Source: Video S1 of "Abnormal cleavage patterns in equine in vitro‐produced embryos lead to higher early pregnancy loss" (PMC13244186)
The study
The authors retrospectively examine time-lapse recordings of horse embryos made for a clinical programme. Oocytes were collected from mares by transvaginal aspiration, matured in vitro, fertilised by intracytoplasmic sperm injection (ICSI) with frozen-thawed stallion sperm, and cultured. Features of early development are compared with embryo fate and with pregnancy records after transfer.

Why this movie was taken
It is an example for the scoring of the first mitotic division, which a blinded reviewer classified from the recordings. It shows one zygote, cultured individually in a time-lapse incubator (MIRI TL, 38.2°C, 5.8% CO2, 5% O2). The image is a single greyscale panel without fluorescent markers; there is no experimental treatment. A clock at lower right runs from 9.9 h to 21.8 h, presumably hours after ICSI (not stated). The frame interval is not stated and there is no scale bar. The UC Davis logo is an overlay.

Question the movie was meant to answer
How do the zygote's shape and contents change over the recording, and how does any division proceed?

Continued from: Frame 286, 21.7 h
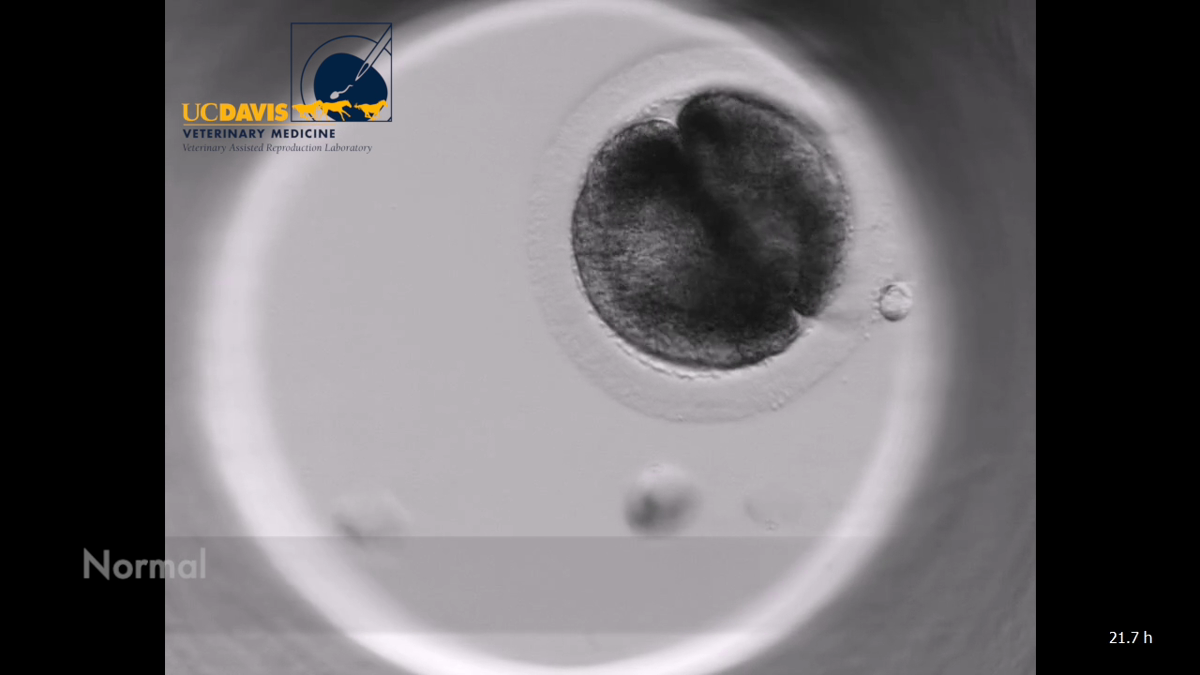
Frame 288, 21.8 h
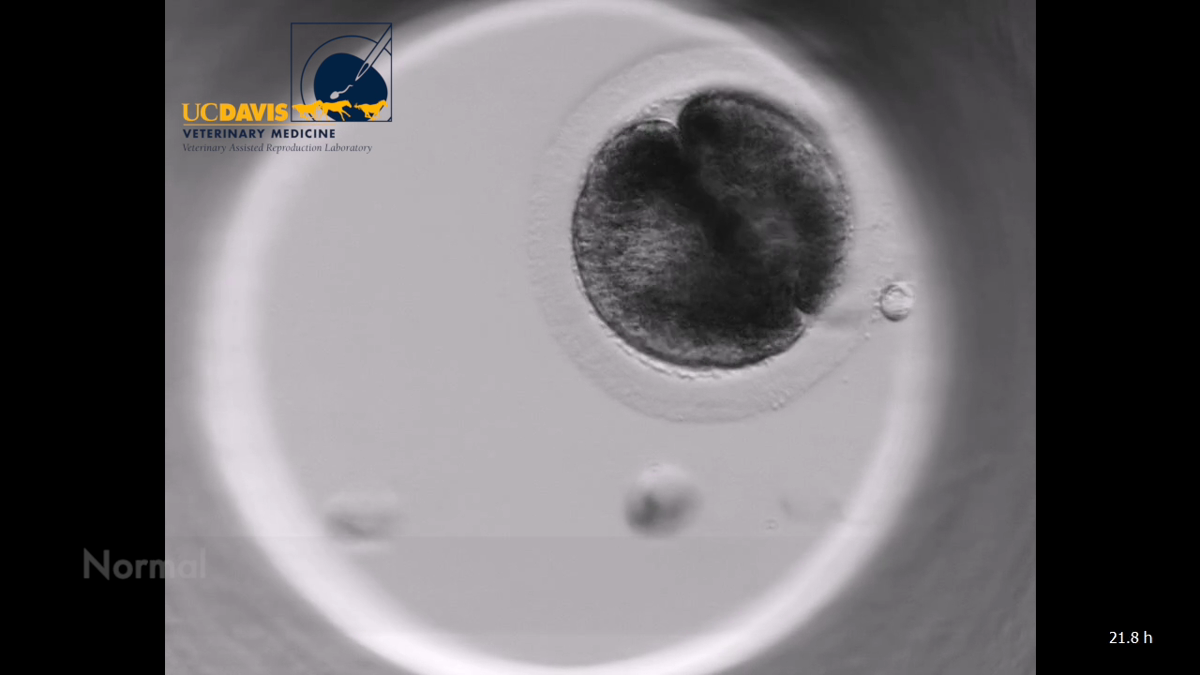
The embryo ends the recording as two cells, with no sign of a second division. The outer membranes stay smooth and the original notch is unchanged, while the far cleft edges a little further around the embryo. The first daughter now covers about 1.8 times its sister's projected area, against about 1.2 times at 20.9 h. A real change in volume that fast is unlikely between separated cells, so the pair has probably been turning so that one daughter overlaps the other.

The cytoplasm shifts only slightly. The streaky pale area persists in the daughter that had been redistributing its lipid. In the other daughter, the faint pale streak also persists and looks a little patchier against the dark lipid along the contact. Slow organelle transport probably continues in both, but turning could do as much, and no nucleus is definite.

The movie therefore shows one zygote cleaving directly into two cells after shedding some cytoplasm, consistent with the "Normal" caption; captions in the study's companion recording name abnormal division patterns, so this one presumably scores the division too. The daughters looked roughly similar in size before the last hour, but a flat view cannot give their true volumes, or show whether each has one intact nucleus or whether the embryo will develop further.

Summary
A horse zygote must bring its parental genomes together, build a spindle and cleave by an actomyosin ring, here largely hidden by lipid. At 9.9 h the cell was smooth, with lipid concentrated on one side and a pale cap. The cap flattened and dented by 10.3-10.4 h while cytoplasm drifted past it in one direction, and by 12.0 h the cell appeared to be pinching clear cytoplasm into the perivitelline space. The cell then rounded up, and a central clear zone, probably the pronuclear region, formed by 13.3 h. It moved toward the shedding side by 14.4 h and faded between about 15 and 16.3 h, possibly at envelope breakdown. A furrow opened at about 16.5 h from one side, with an opposite indentation by about 17.0 h. A thin boundary between two blastomeres appeared from about 18.2 h. The surfaces then smoothed, organelles kept moving, the pair probably turned within the zona after about 20.9 h, and no second division began by 21.8 h. Cortical tension and microtubule transport are likely drivers, but neither was imaged.

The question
The movie answers it clearly for outward shape and division, but only partly for contents. The zygote deformed on one side (10.4 h), shed or blebbed cytoplasm (12.0 h), rounded up, then cleaved directly into two cells. The furrow shows at 16.7 h and two cells remain at 21.3 and 21.8 h; no third cell appears. This fits the "Normal" caption, since the study's companion recording uses "Direct", "Indirect" and "Explosive" for other divisions. The daughters' projected areas differed by about 1.2-1.3 times from 19.2 to 20.9 h, and by about 1.8 times at the end. The late change is probably overlap as the pair turned, so the true volume ratio is unknown. The contents reorganised from lopsided lipid to a clear centre (13.3 h), then lipid divided between both daughters. Pronuclei, spindle and daughter nuclei were never clearly resolved, so chromosome segregation and developmental potential remain unknown.

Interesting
First, the extruded material largely disappears: vesicles crowd the perivitelline space at 16.7 h but little remains at 21.8 h. The blastomeres may have taken blebs back, so my "shed" may overstate the loss; breakdown or displacement out of focus could also explain it. Zygotes in the companion recording that go on to divide abnormally also shed vesicles, so shedding by itself does not mark a normal division. I am confident of the clearing, not the cause. Membrane labelling and three-dimensional volume measurements would test this.

Second, the clear zone moves off-centre by 14.4-14.9 h, yet the furrow opens roughly 75° around the cell from that direction, and a faint pale streak lies across the furrow at 16.6-16.7 h. The clear zone may thus have shifted along the future spindle axis and not toward the furrow. Confidence is low from one embryo and weak contrast; live imaging of tubulin, DNA and myosin would test it.

Third, a pale centre reappears in one daughter more clearly than in the other. They may differ in nuclear position or lipid inheritance, but the turning of the pair is a strong alternative. Confidence is low; DNA and lipid staining with optical sectioning would test it.

